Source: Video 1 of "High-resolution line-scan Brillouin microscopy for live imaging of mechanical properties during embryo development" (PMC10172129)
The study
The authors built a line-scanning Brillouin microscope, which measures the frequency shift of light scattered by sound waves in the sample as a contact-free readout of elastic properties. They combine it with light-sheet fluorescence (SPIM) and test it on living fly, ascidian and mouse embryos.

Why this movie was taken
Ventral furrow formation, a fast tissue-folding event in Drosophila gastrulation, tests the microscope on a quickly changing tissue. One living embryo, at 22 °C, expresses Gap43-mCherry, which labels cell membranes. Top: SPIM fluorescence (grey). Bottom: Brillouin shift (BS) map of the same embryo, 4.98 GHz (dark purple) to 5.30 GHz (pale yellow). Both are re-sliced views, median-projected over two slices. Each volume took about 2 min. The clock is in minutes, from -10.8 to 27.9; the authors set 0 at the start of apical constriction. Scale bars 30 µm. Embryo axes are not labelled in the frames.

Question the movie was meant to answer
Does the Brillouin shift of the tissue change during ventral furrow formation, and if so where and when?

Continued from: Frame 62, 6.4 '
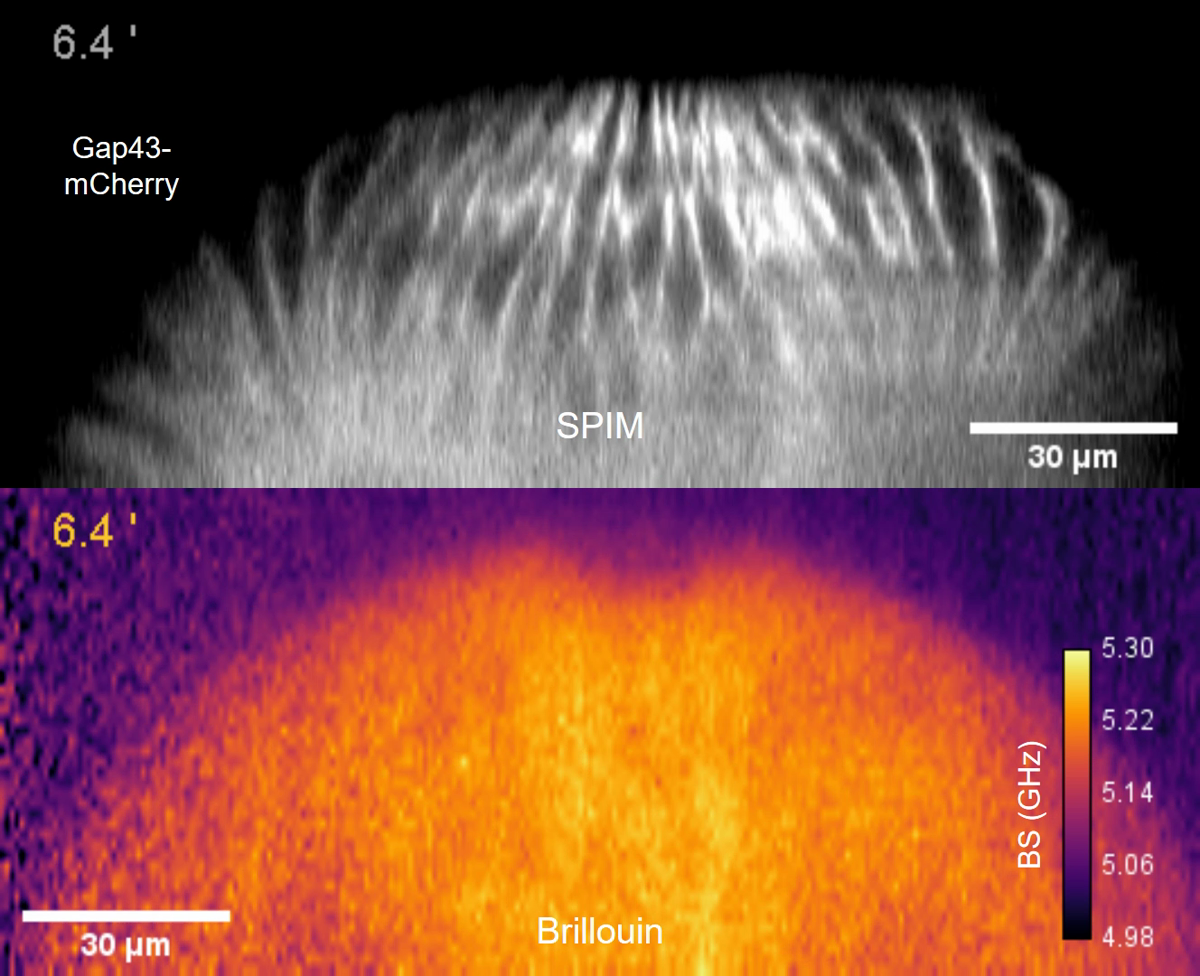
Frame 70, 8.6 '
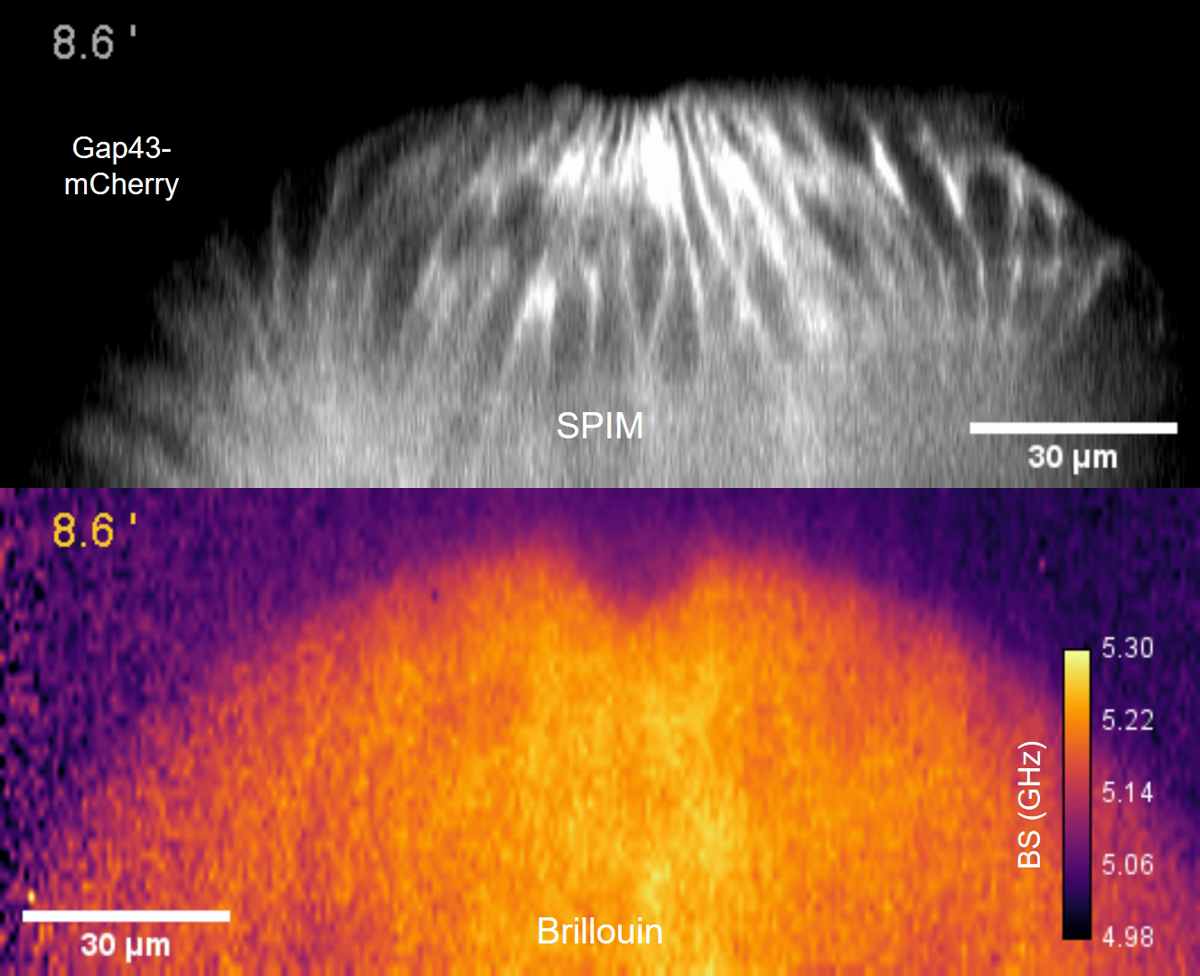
The ventral cells are now driving the furrow inward: apical constriction has turned the shallow dip into a V-shaped groove about 7 µm deep in the Brillouin map, with its shoulders drawing together from about 32 to 26 µm apart. Central apices crowd to about 2 µm, and Gap43-mCherry membranes packed beneath them merge into a bright mass. Several dark ovals, probably nuclei, now sit 30–35 µm deep in wedge-shaped bodies, so cytoplasm is apparently still being pushed basally, without clear shortening.

Flank walls have shifted roughly 5 µm toward the midline and slant more steeply while their cells keep broad apices. This supports junctional pulling on lateral neighbours that do not constrict.

The central Brillouin rise strengthens to about 15–25 MHz between 5 and 25 µm deep, and falls to a few MHz around 25–35 µm, where the ovals lie. It therefore fills the elongated apical half of the cells rather than the contractile apices or the deep bodies. From other work, microtubules in this compartment align along the cell axis as the furrow folds (PMC12259986); they are not labelled here. The membrane surface dips only about 2 µm, less than the Brillouin dip 2 min earlier, so timing alone cannot explain the mismatch; different slices or blur probably contribute.

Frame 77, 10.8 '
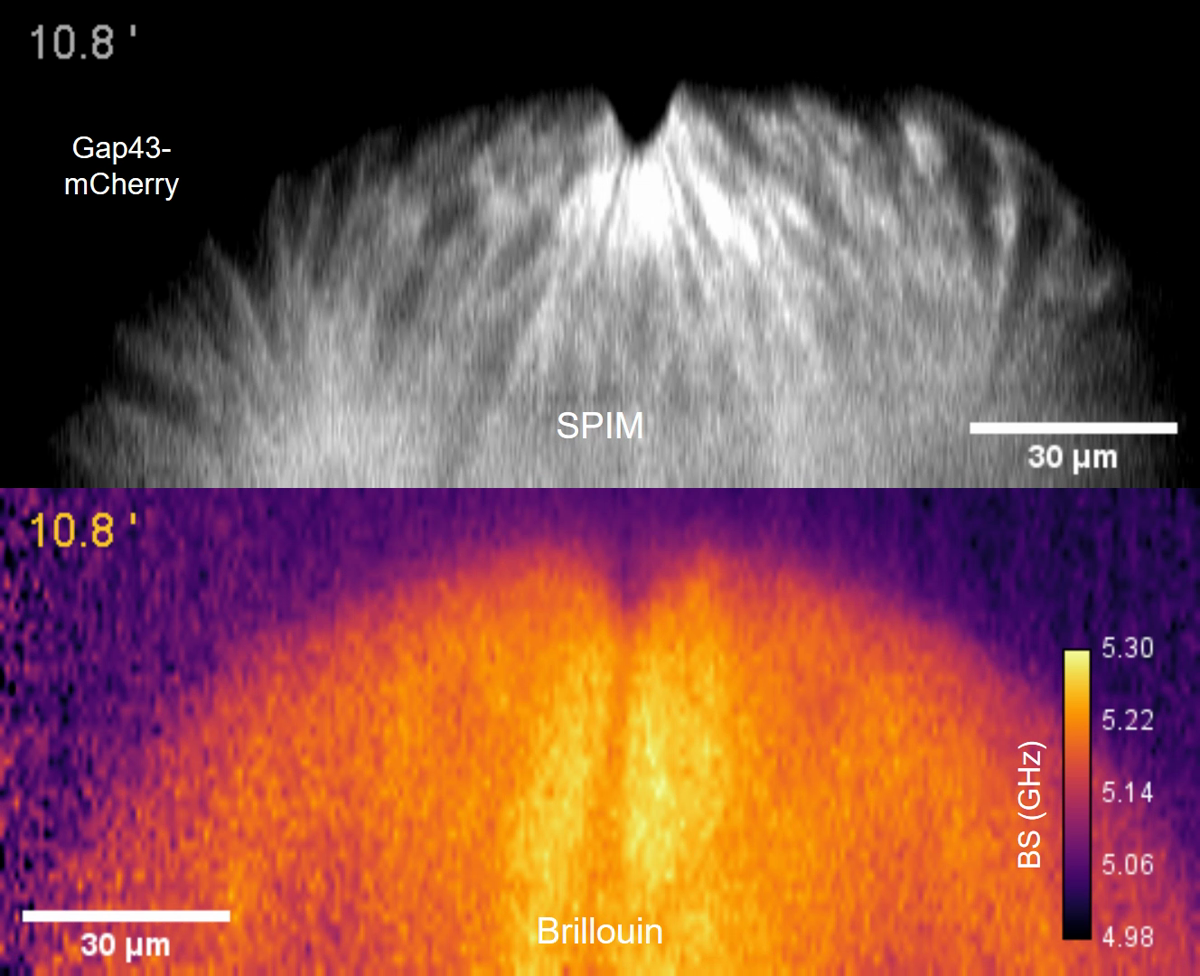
The ventral cells have moved from tightening their apices to sinking inward, and the furrow is now deepening quickly. The Gap43-mCherry surface, which dipped only about 2 µm, now forms a groove about 9 µm deep and 11 µm across its mouth. The bright mass of crowded membranes has descended about 6 µm with the apices, and their lateral walls fan out from the groove floor. The sharp shoulders show neighbours being drawn to the lip, probably through junctional tension. The deep dark ovals and basal ends are no longer clear, so shortening of these cells, known from other work to drive invagination, cannot be confirmed.

The Brillouin groove keeps a similar depth but narrows to a cleft. The central shift rises to about 5.25–5.28 GHz in two bands flanking the midline, higher on one side. This strengthens the case for a change in the furrowing tissue. The lower-shift seam between them runs some 25 µm beneath the groove, too deep to be simply its fluid, so optical distortion by the steep surface may contribute to the split.

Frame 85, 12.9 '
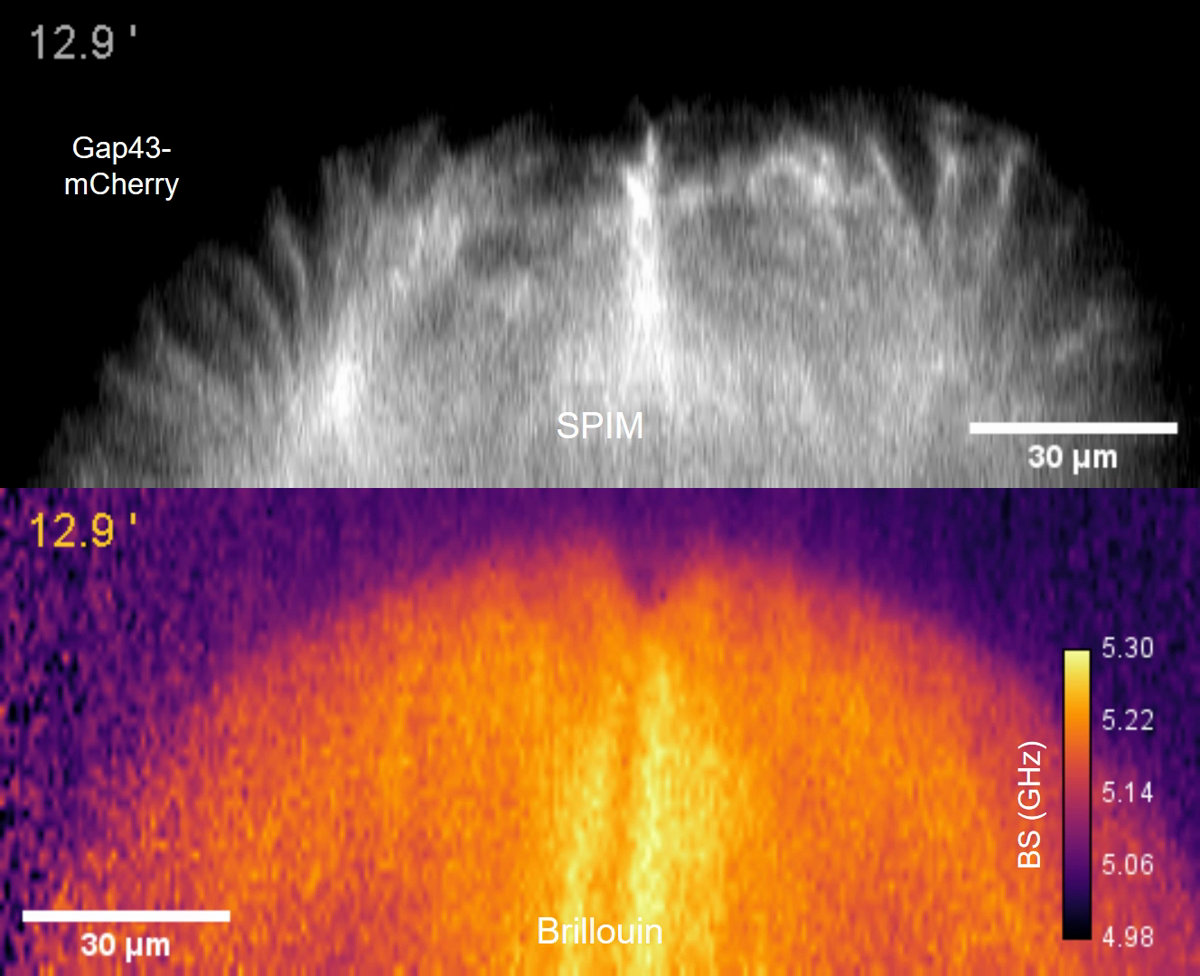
The ventral cells have gone from forming a groove to being internalised within about 2 min, the fast step of invagination. In the Gap43-mCherry image the groove, open by 11 µm at 10.8 min, has closed: its lips meet at a bright midline seam running about 30 µm inward. Below it the membranes flare out, probably marking the tucked-in mesoderm. Neighbours now cover the site, with broader, dim apical regions, and the surface has sunk by about 5 µm on one side. From other work, mesodermal cells shorten as they internalise, and compression from the lateral ectoderm probably helps (PMC9081377); blurred outlines prevent confirming either.

The Brillouin map keeps an open notch about 7 µm deep, perhaps because it was sampled at a different moment or slice. The high-shift zone reaches its peak, near 5.27–5.29 GHz, and moves inward. At the midline it drops between 15 and 25 µm deep but rises to over 30 MHz above baseline at 35–50 µm, which suggests the signal travels with the invaginating tissue. At the same time tissue more than 35 µm below the flanks falls some 20–30 MHz below its early values, while the outer flank layer holds steady or rises slightly. Yolk and cell bases rearranging around the incoming mesoderm could cause this, or light lost at depth. The lower-shift streak now lies beside the notch, further weakening a cleft-fluid explanation.

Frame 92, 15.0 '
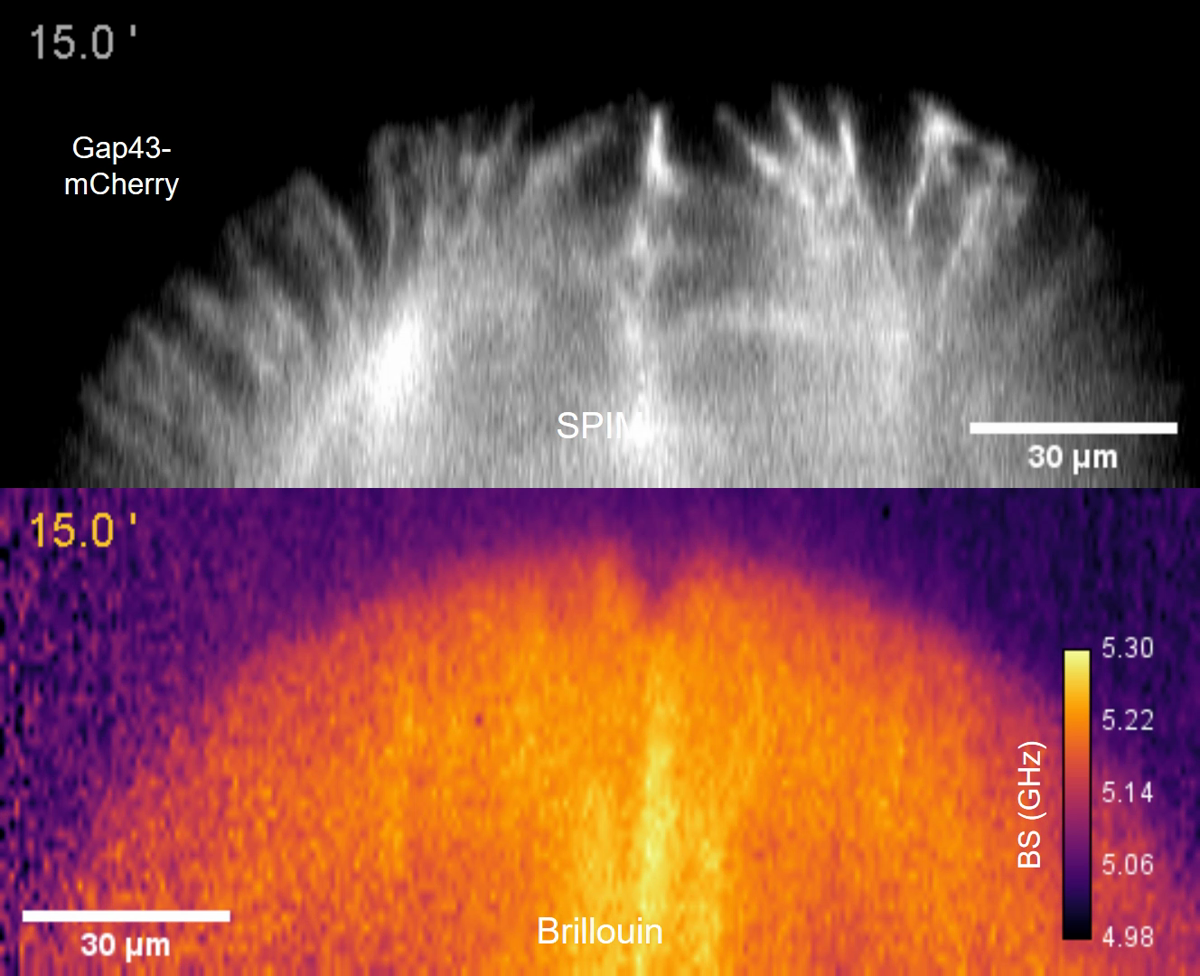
The ventral cells have now tucked inside, and their neighbours are still being drawn over them. The broad Gap43-mCherry seam has thinned to a bright tip at the surface and a faint line leading to a bright mass about 45 µm deep, so the crowded mesodermal membranes have probably moved several micrometres further in. On one flank, the bright basal patch has shifted about 8 µm toward the midline. This fits lateral ectoderm advancing ventrally, through junctional pull, its own shortening or both. Sharp walls beside the seam lean sideways, as in stretched neighbours. Apart from a narrow notch, the surface in the Brillouin map has regained its convex outline, so the fold no longer bends the sheet on either side.

The Brillouin rise is receding from the surface inward. Midline tissue between 20 and 35 µm deep is back near its early values, and one side band has faded to about 5.24 GHz. What remains is a midline streak about 5 µm wide near 5.26–5.28 GHz, strongest below 35 µm, with the centre there still 15–30 MHz above baseline. The upper tissue now belongs to neighbours that replaced the mesoderm, so part of this decline is tissue exchange; the internalised cells may also be relaxing as constriction and crowding ease.

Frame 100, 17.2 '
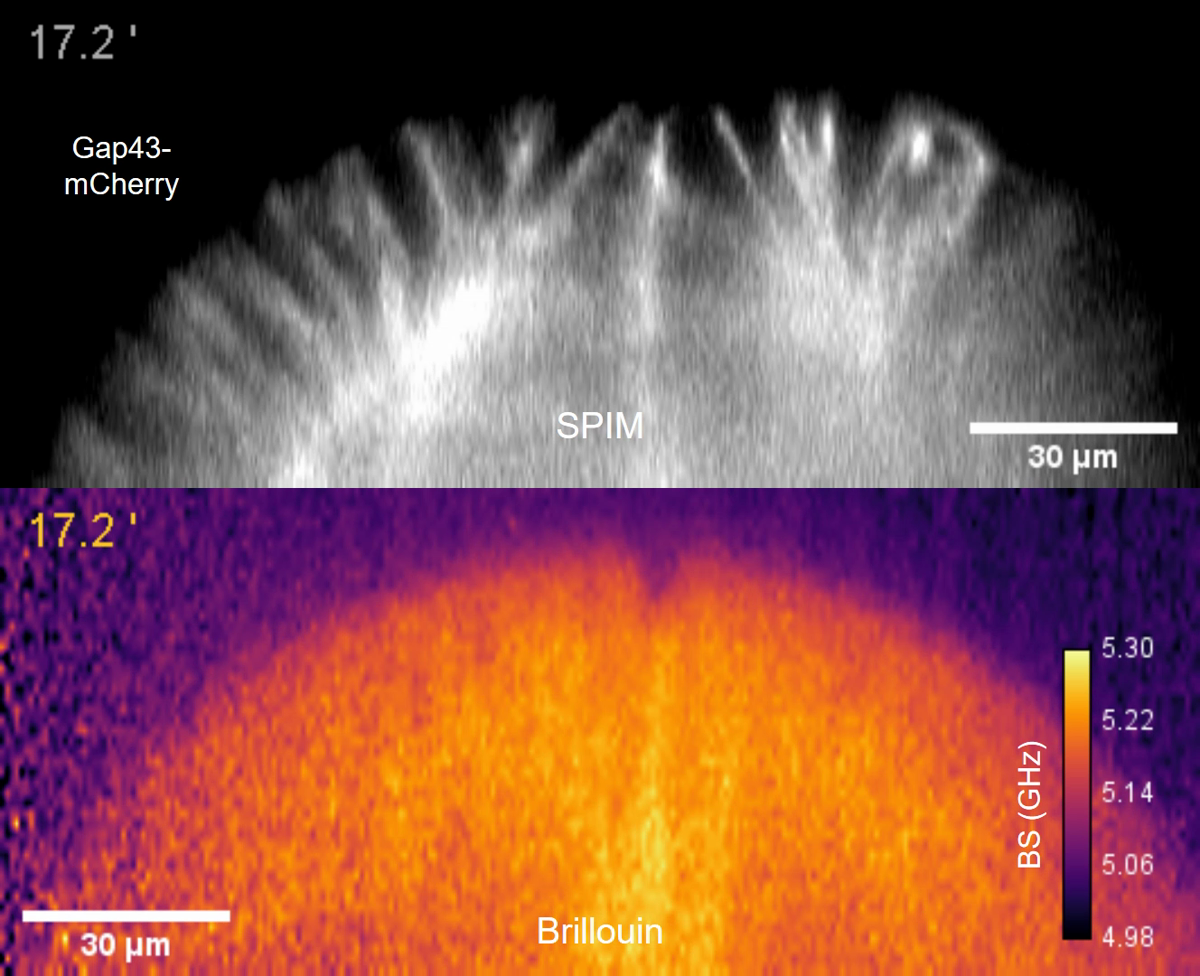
The lateral ectoderm is still closing over the internalised mesoderm, and the midline is becoming a simple contact between the two sides. The bright basal Gap43-mCherry patch on the left flank has moved another 8–10 µm toward the midline and a few micrometres nearer the surface, while the cells above it lean further that way. This supports continued ventral movement of the ectoderm, though pull and active shortening remain indistinguishable. A thin, straight seam joins the two sides, flanked by broad cells whose walls splay apart below the surface, probably mesectoderm. The deep membrane mass has dimmed, so the mesoderm may be sinking or spreading out beyond clear view.

A domed outline about 14 µm wide on the right may be a rounding cell, but without a chromatin marker mitosis is only a guess.

The Brillouin rise falls further, to about 5.24–5.26 GHz, strongest near 40 µm depth. A notch about 6 µm deep persists, so distortion at the groove alone poorly explains the decline; relaxation or tissue displacement fits better.

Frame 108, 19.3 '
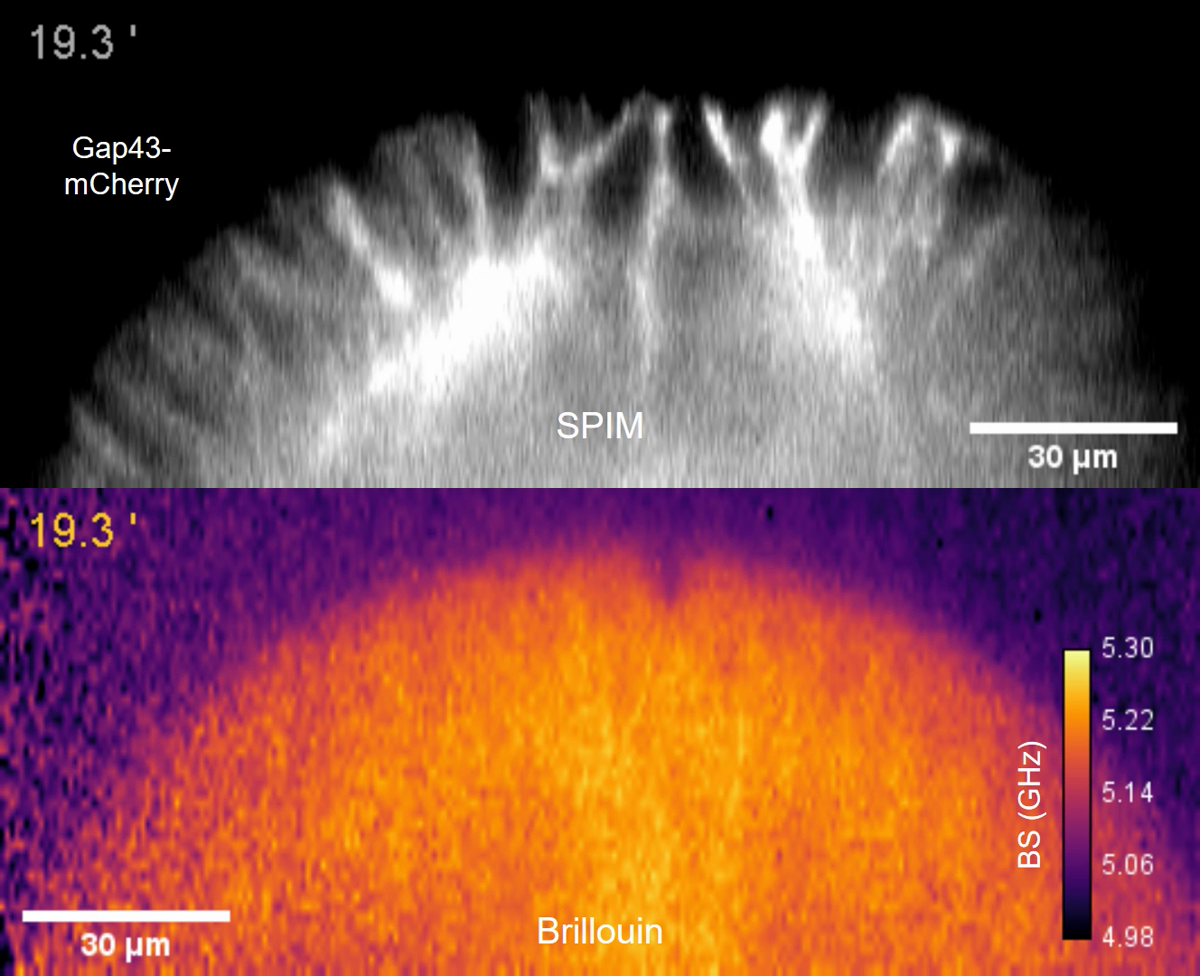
The ectoderm is still converging on the midline as the sheet settles over the internalised mesoderm. The left bright basal Gap43-mCherry patch has lengthened into an oblique band, its leading end about 8 µm closer to the midline and slightly nearer the surface. A clearer oblique band now mirrors it on the right, so both sides probably tuck beneath the midline cells. The band's leading end is only about 23 µm deep, which suggests shorter cells there, though a tilted section could also do this.

The seam remains a thin, slightly wavy line, traceable to roughly 35–38 µm; its bright tip has dimmed, perhaps as apical crowding dissolves. The domed outline on the right has lost its round shape, so it does not strengthen the mitosis guess.

The Brillouin midline streak has faded into a diffuse zone of about 5.22–5.25 GHz. Down to about 45 µm the midline is within some 8 MHz of its values before constriction, with only a faint excess in the deepest tissue, while the notch stays about 5–6 µm deep. The response is therefore transient within the sampled depth, about 6 min after its peak, but deeper mesoderm may be escaping detection.

